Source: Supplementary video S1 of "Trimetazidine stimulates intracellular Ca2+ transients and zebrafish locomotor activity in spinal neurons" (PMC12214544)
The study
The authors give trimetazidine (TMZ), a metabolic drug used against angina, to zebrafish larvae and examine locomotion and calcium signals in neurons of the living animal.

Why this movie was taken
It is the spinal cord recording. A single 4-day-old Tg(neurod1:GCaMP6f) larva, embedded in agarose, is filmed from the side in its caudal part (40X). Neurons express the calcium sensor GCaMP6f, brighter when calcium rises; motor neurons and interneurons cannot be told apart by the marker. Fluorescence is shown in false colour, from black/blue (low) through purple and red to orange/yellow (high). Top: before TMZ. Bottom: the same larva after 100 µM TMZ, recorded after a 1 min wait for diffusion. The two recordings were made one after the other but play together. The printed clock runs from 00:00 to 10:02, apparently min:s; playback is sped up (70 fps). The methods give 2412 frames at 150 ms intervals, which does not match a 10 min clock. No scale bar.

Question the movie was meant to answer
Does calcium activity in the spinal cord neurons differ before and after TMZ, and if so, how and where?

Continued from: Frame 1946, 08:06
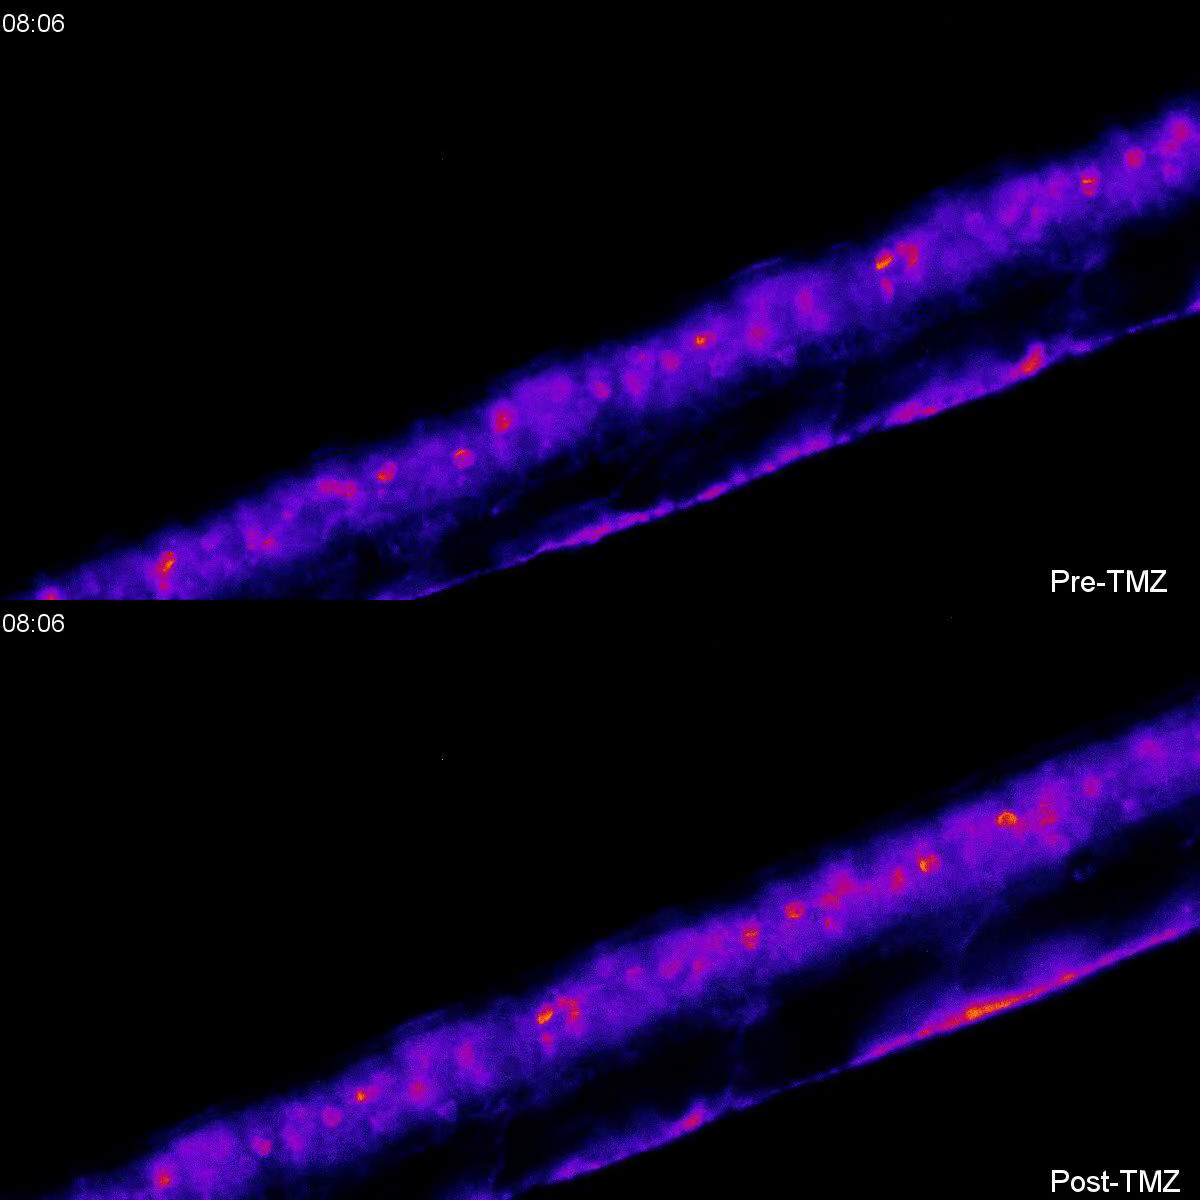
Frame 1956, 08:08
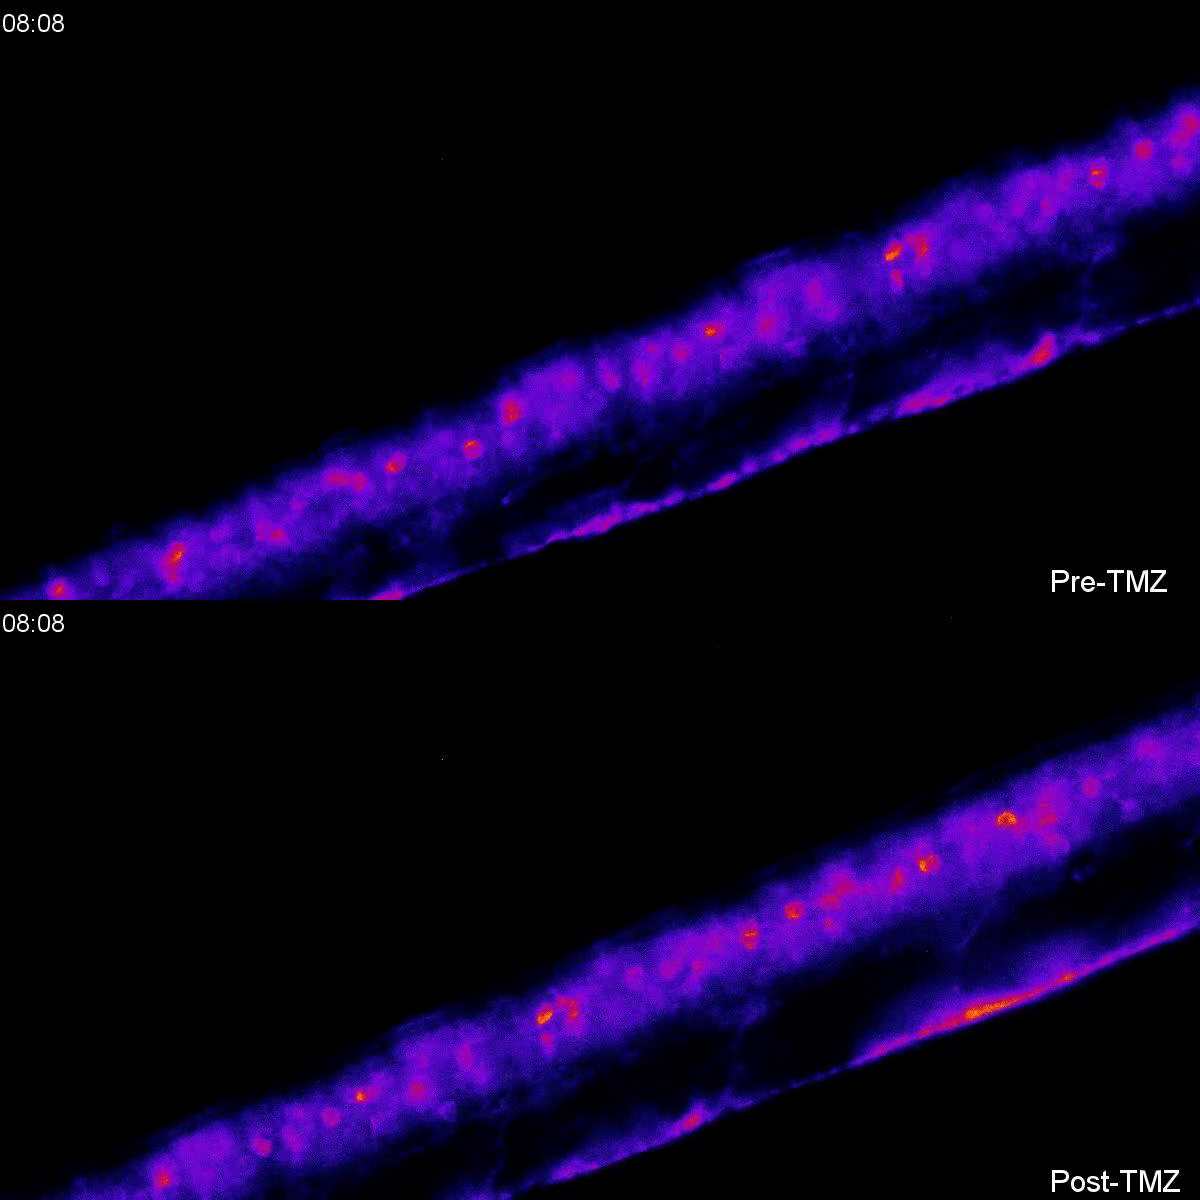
The untreated spinal cord fires another brief motor burst. Between 8:06 and 8:07 the pre-TMZ body slips along its axis by nearly a cell diameter, carrying cord and ventral margin together. Somata and neuropil are about 13% brighter at 8:07, slightly more toward the probable rostral end and including the trio, while the margin does not brighten. By 8:08, about a second later, the cord has dimmed most of the way to rest and the body has started to slide back. Decaying calcium with slower elastic recoil matches the earlier untreated bursts, and the true peak may have fallen between frames. A small focus change during the slip could contribute.

Counting the small rise at 0:02, this is the sixth burst before TMZ, and each came with a slip of the body. The untreated cord therefore fires about once every one to three minutes.

After TMZ, the cord stays at rest, its neurons unchanged and the body still, extending the quiet spell.

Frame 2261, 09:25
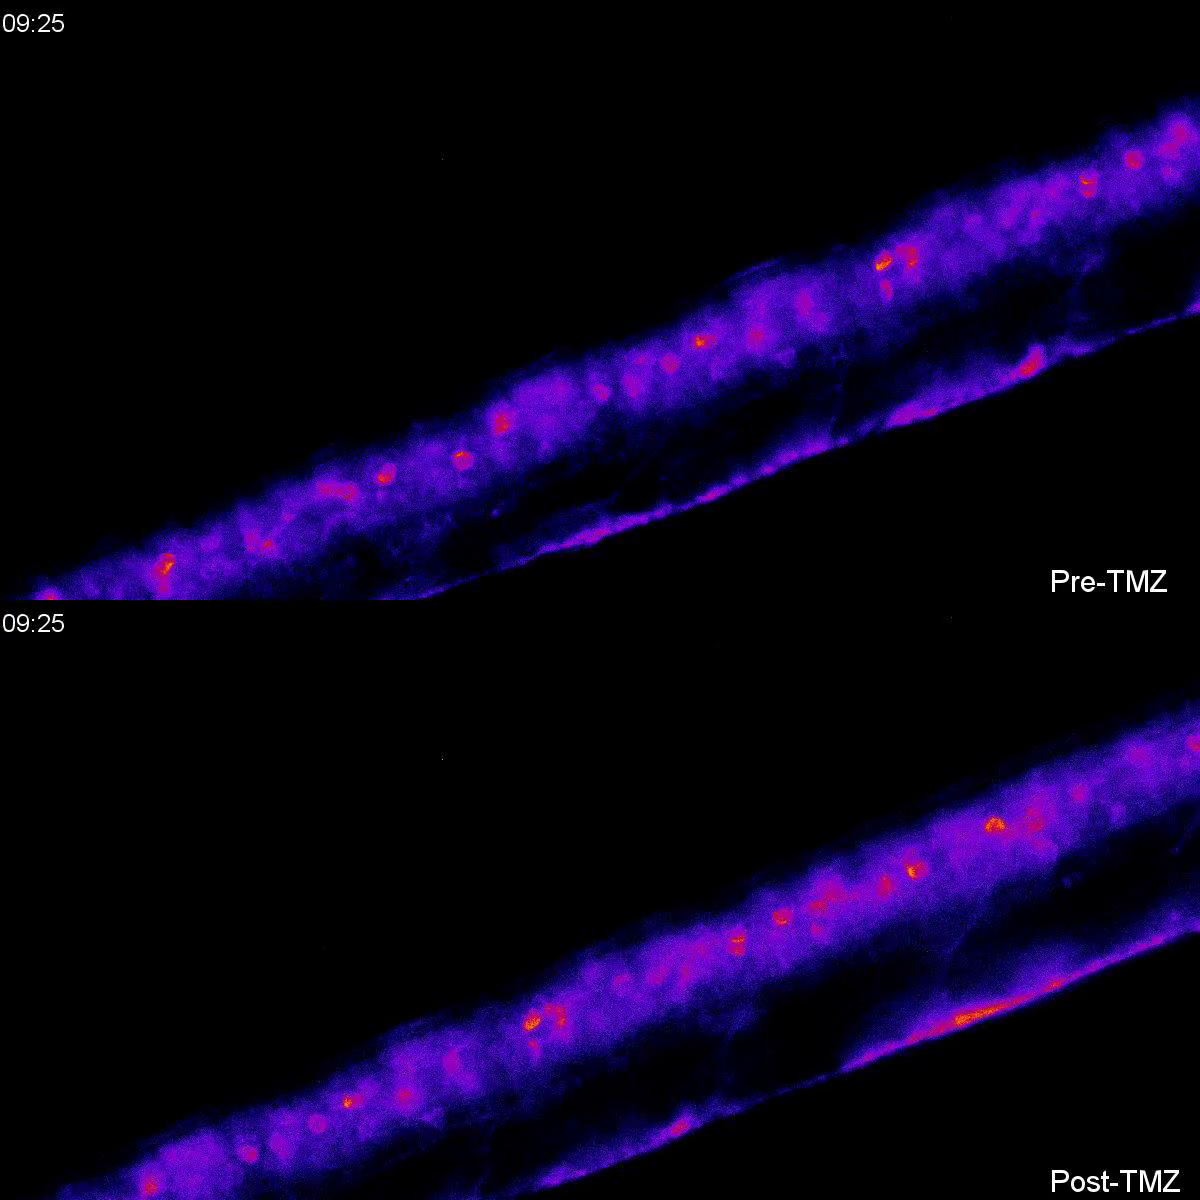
Both spinal cords rest through this interval: calcium stays low in somata and neuropil, with no cord-wide rise. Before TMZ, the body finishes sliding back along its axis, mostly by 8:21, and the diffuse cord signal settles slightly, then both hold nearly steady. This recoil fits recovery from the 8:07 burst, though the ventral margin also dims a little, so bleaching may contribute.

After TMZ, the body only creeps along its axis and the same somata stand out. Two minutes have passed since the 7:18 burst, the longest quiet spell in this recording. The trio still nearly matches its pre-TMZ level.

The treated cord's extra activity is therefore concentrated in the first six minutes, when it fired about every 5 s; since then it has been no busier than the untreated cord. A drug effect that wanes, arousal from handling or solution change that subsides, or a spontaneous bout of activity could each explain this; one larva without a vehicle recording cannot separate them.

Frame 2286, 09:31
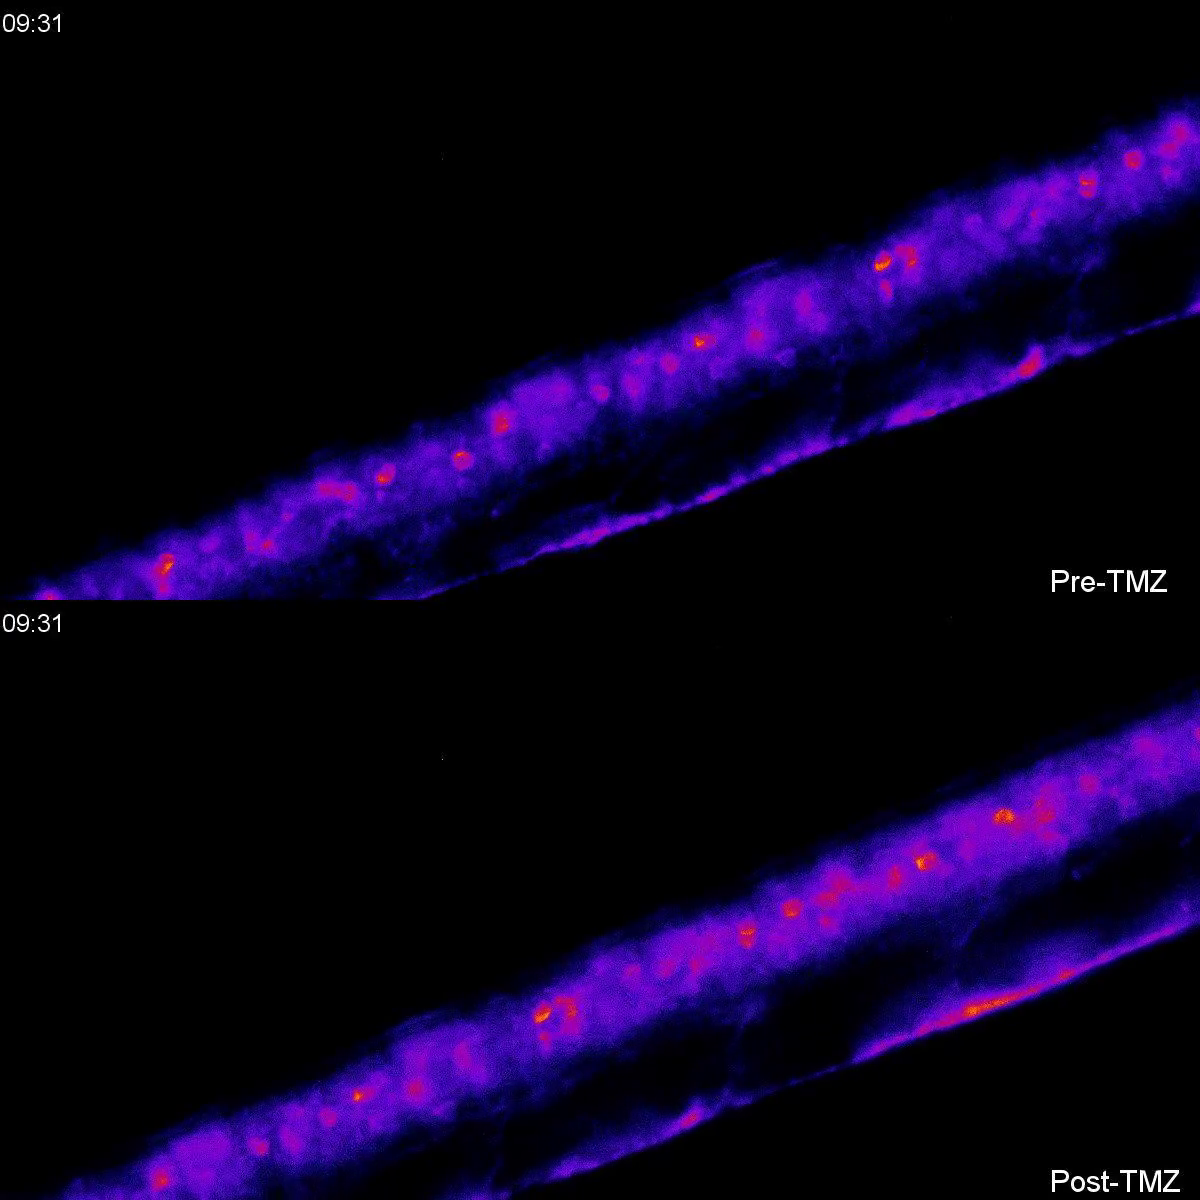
The post-TMZ spinal circuits have probably just fired a motor burst, ending a quiet spell of a little over two minutes. Calcium stays low and the body still in every sample through 9:30. By 9:31 the trunk has slipped along its axis, carrying cord and ventral margin together, and the diffuse signal around the somata is modestly fuller along the visible cord, while the margin is no brighter and perhaps slightly dimmer. That matches 7:20, so the burst's peak was probably missed and this is decaying calcium. The brightest soma looks more filled, as it did then, so refocusing during the slip could contribute; elastic recoil with dimming would support a burst.

If real, the treated network has not fallen silent late in the recording but fires sparsely, softening my view that its activity is confined to the first six minutes.

Before TMZ, the cord stays quiet and still.

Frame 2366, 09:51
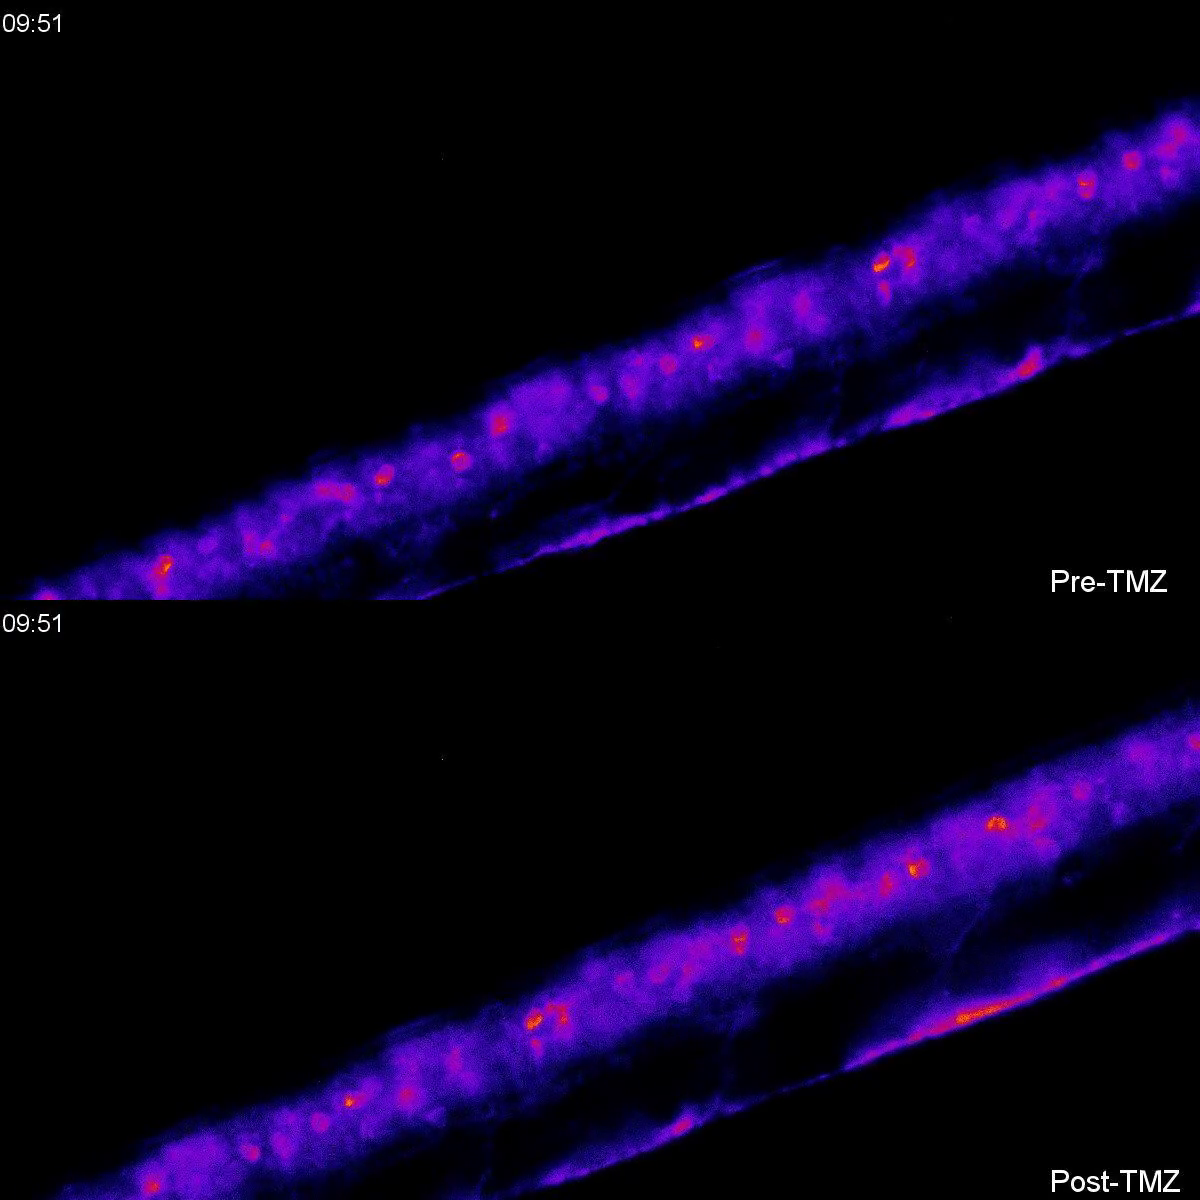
The post-TMZ spinal circuits return to rest, probably after a motor burst just before 9:31. By 9:35 the diffuse signal around the somata has dimmed along the visible cord while the ventral margin holds, and the trunk has slid part of the way back along its axis. It then eases back more slowly to 9:51 with no new rise in calcium. Fast dimming followed by slower mechanical relaxation fits firing that has stopped, GCaMP6f releasing calcium, and body and agarose recoiling elastically. This is the recovery I asked for, so the 9:31 burst is now more credible, though its peak was not seen. Some refocusing accompanied the recoil: the brightest soma is again a rim around a darker centre, and a thin process below the cord, perhaps a motor axon, is clearer.

Before TMZ, the cord stays quiet, with only slight drift. The trio's resting signal remains similar in the two recordings, so the early plateau difference has not returned after this probable burst.

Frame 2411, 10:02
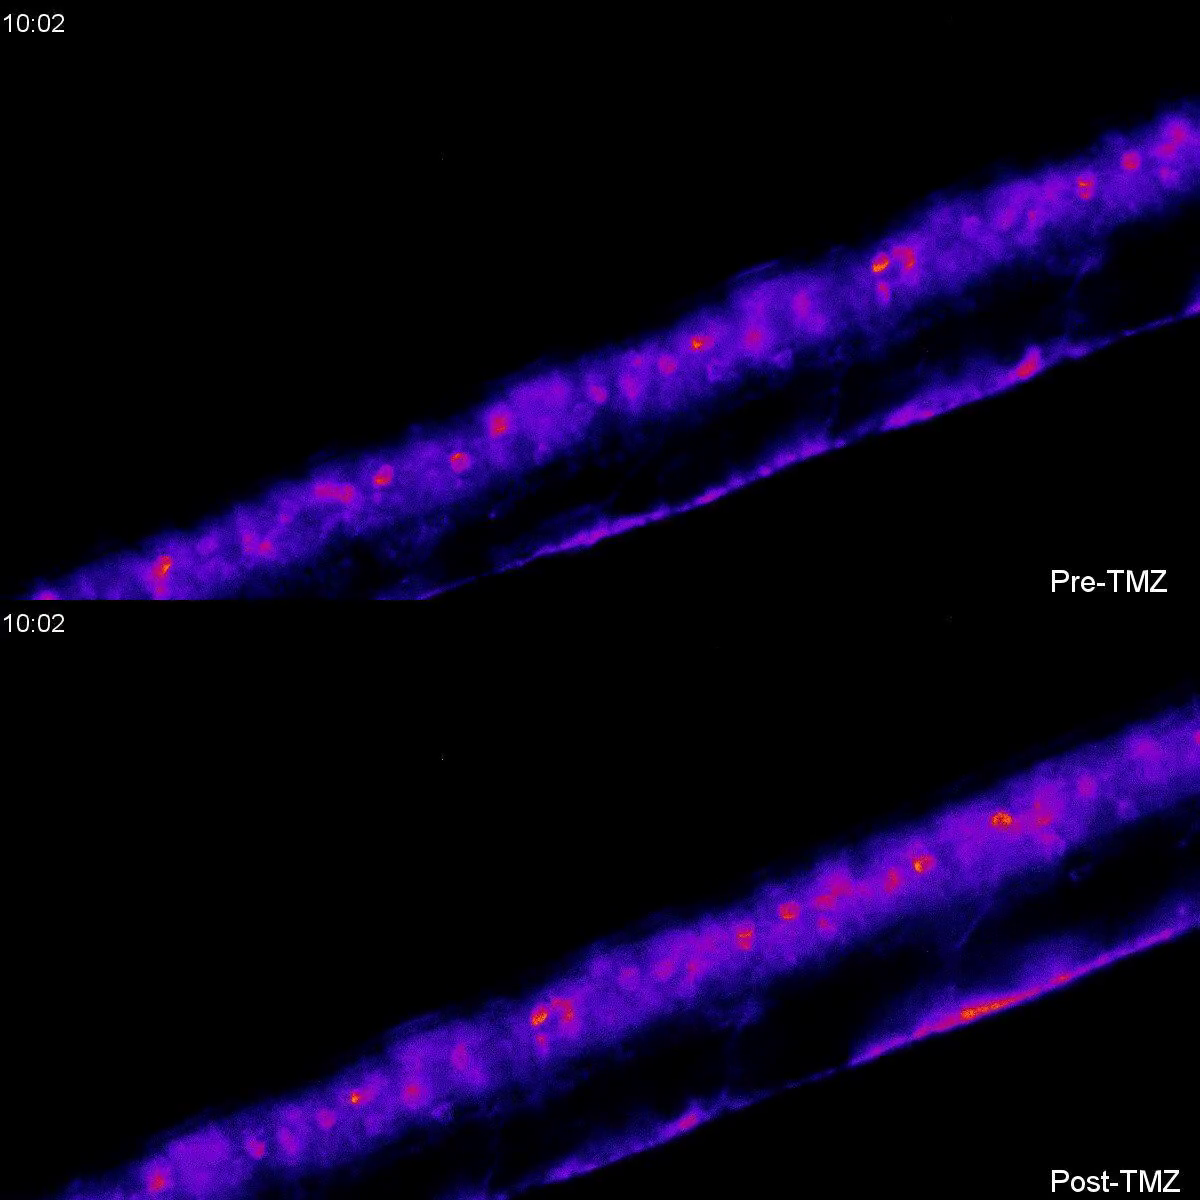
The post-TMZ spinal circuits fire in a strong cord-wide burst at 9:52, about 20 s after the one at 9:31. Calcium rises by about 55% in the matched stretch, most toward the probable rostral end, and neurons barely visible at rest light up in clusters between the brighter cells. The ventral margin hardly changes and cells stay resolved, so this is network recruitment rather than refocusing. By 9:55 calcium is nearly back to rest, and the trunk has slipped along its axis by about a cell diameter, then creeps back, fitting a vigorous swim attempt. In its gradient, size and slip this burst resembles the untreated one at 2:35 more than the train of the first six minutes.

The trio's resting signal stays close to its pre-TMZ level. Before TMZ, the cord stays quiet.

Overall, I count about 49 bursts after TMZ, 46 of them by 5:42, against six before, mostly with stronger movement. That shows more frequent synchronous firing early in the post-TMZ recording rather than larger bursts or a lasting calcium rise, but one larva with no vehicle control cannot attribute it to the drug.

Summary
The spinal cord's interneurons set the swimming rhythm and motor neurons drive the trunk muscles. When they fire, calcium enters and GCaMP6f brightens. Both cords fired in brief synchronous bursts, in which somata and neuropil brightened along the visible cord while the ventral margin hardly changed.

Before TMZ, six bursts appeared (a small one at 0:02, then 2:05, 2:35, 5:22, 7:11 and 8:07). Each came with a slip of the trunk along its axis, usually by about a cell diameter, and a slow recoil. After TMZ, the cord fired about 46 bursts from 0:12 to 5:42, a median of 5 s apart and about every 4 s after 4:09. Most were 10–30% above rest with little or no movement. A vigorous burst at 5:42 ended this train. Only three followed, at 7:18, 9:31 and 9:52.

At rest, post-TMZ neurons, including a recognisable trio, began 1.2–1.4 times brighter than their pre-TMZ partners. The gap shrank slowly during the train and had nearly closed by 6:00.

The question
Yes, activity differed, chiefly in frequency and timing. Cord-wide bursts were far more frequent after TMZ (about 49 against six), but the excess lies before 5:43; afterwards the treated cord fired three times and the untreated cord twice. The bursts engaged the whole visible cord rather than one local group. They were not larger: the 2:35 pre-TMZ burst rose about 60% in the shared stretch, against 33% at most within the train where movement allows measurement and 55% at 9:52. The early resting difference did not last, and focus or bleaching may explain some of it. Counts are minimums, since very short bursts could fall between frames about 1.25 s apart, and the intervals depend on the printed clock. One larva, recorded in fixed order without a vehicle control, cannot attribute the change to TMZ or separate motor neurons from interneurons.

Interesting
First, there seem to be two kinds of burst. Those before TMZ, and the late ones at 9:31 and 9:52, came with a lasting slip and, apart from the small opening one, were clearly strongest toward the probable rostral end. Bursts in the train rose about equally along the same stretch and moved the body little. These may be vigorous swims or struggles against weak, slow swims; in other larvae, different spinal V2a neurons are recruited at slow and fast speeds (PMC11407768). Confidence is moderate for the pattern, because a focus change can imitate a gradient, and low for the cause. Tail tracking or motor nerve recordings with imaging of identified neurons would test it.

Second, the train became more regular and then stopped within a second or two of the 5:42 burst. A refractory period, fading arousal or a waning drug action could each do this. Confidence in the timing is high, in the cause low. Repeats with vehicle, then spinal transection to remove descending drive, would separate them.

Third, the resting gap closed mostly as the train ended, so frequent firing may have held calcium up. However, the gap existed before the first burst, the trunk slipped at 5:42, and even the ventral margin was brighter at post-TMZ 0:00 than at pre-TMZ 10:02, which points to reversible bleaching or refocusing as well. Confidence is low; a calcium-insensitive reference protein would test it.

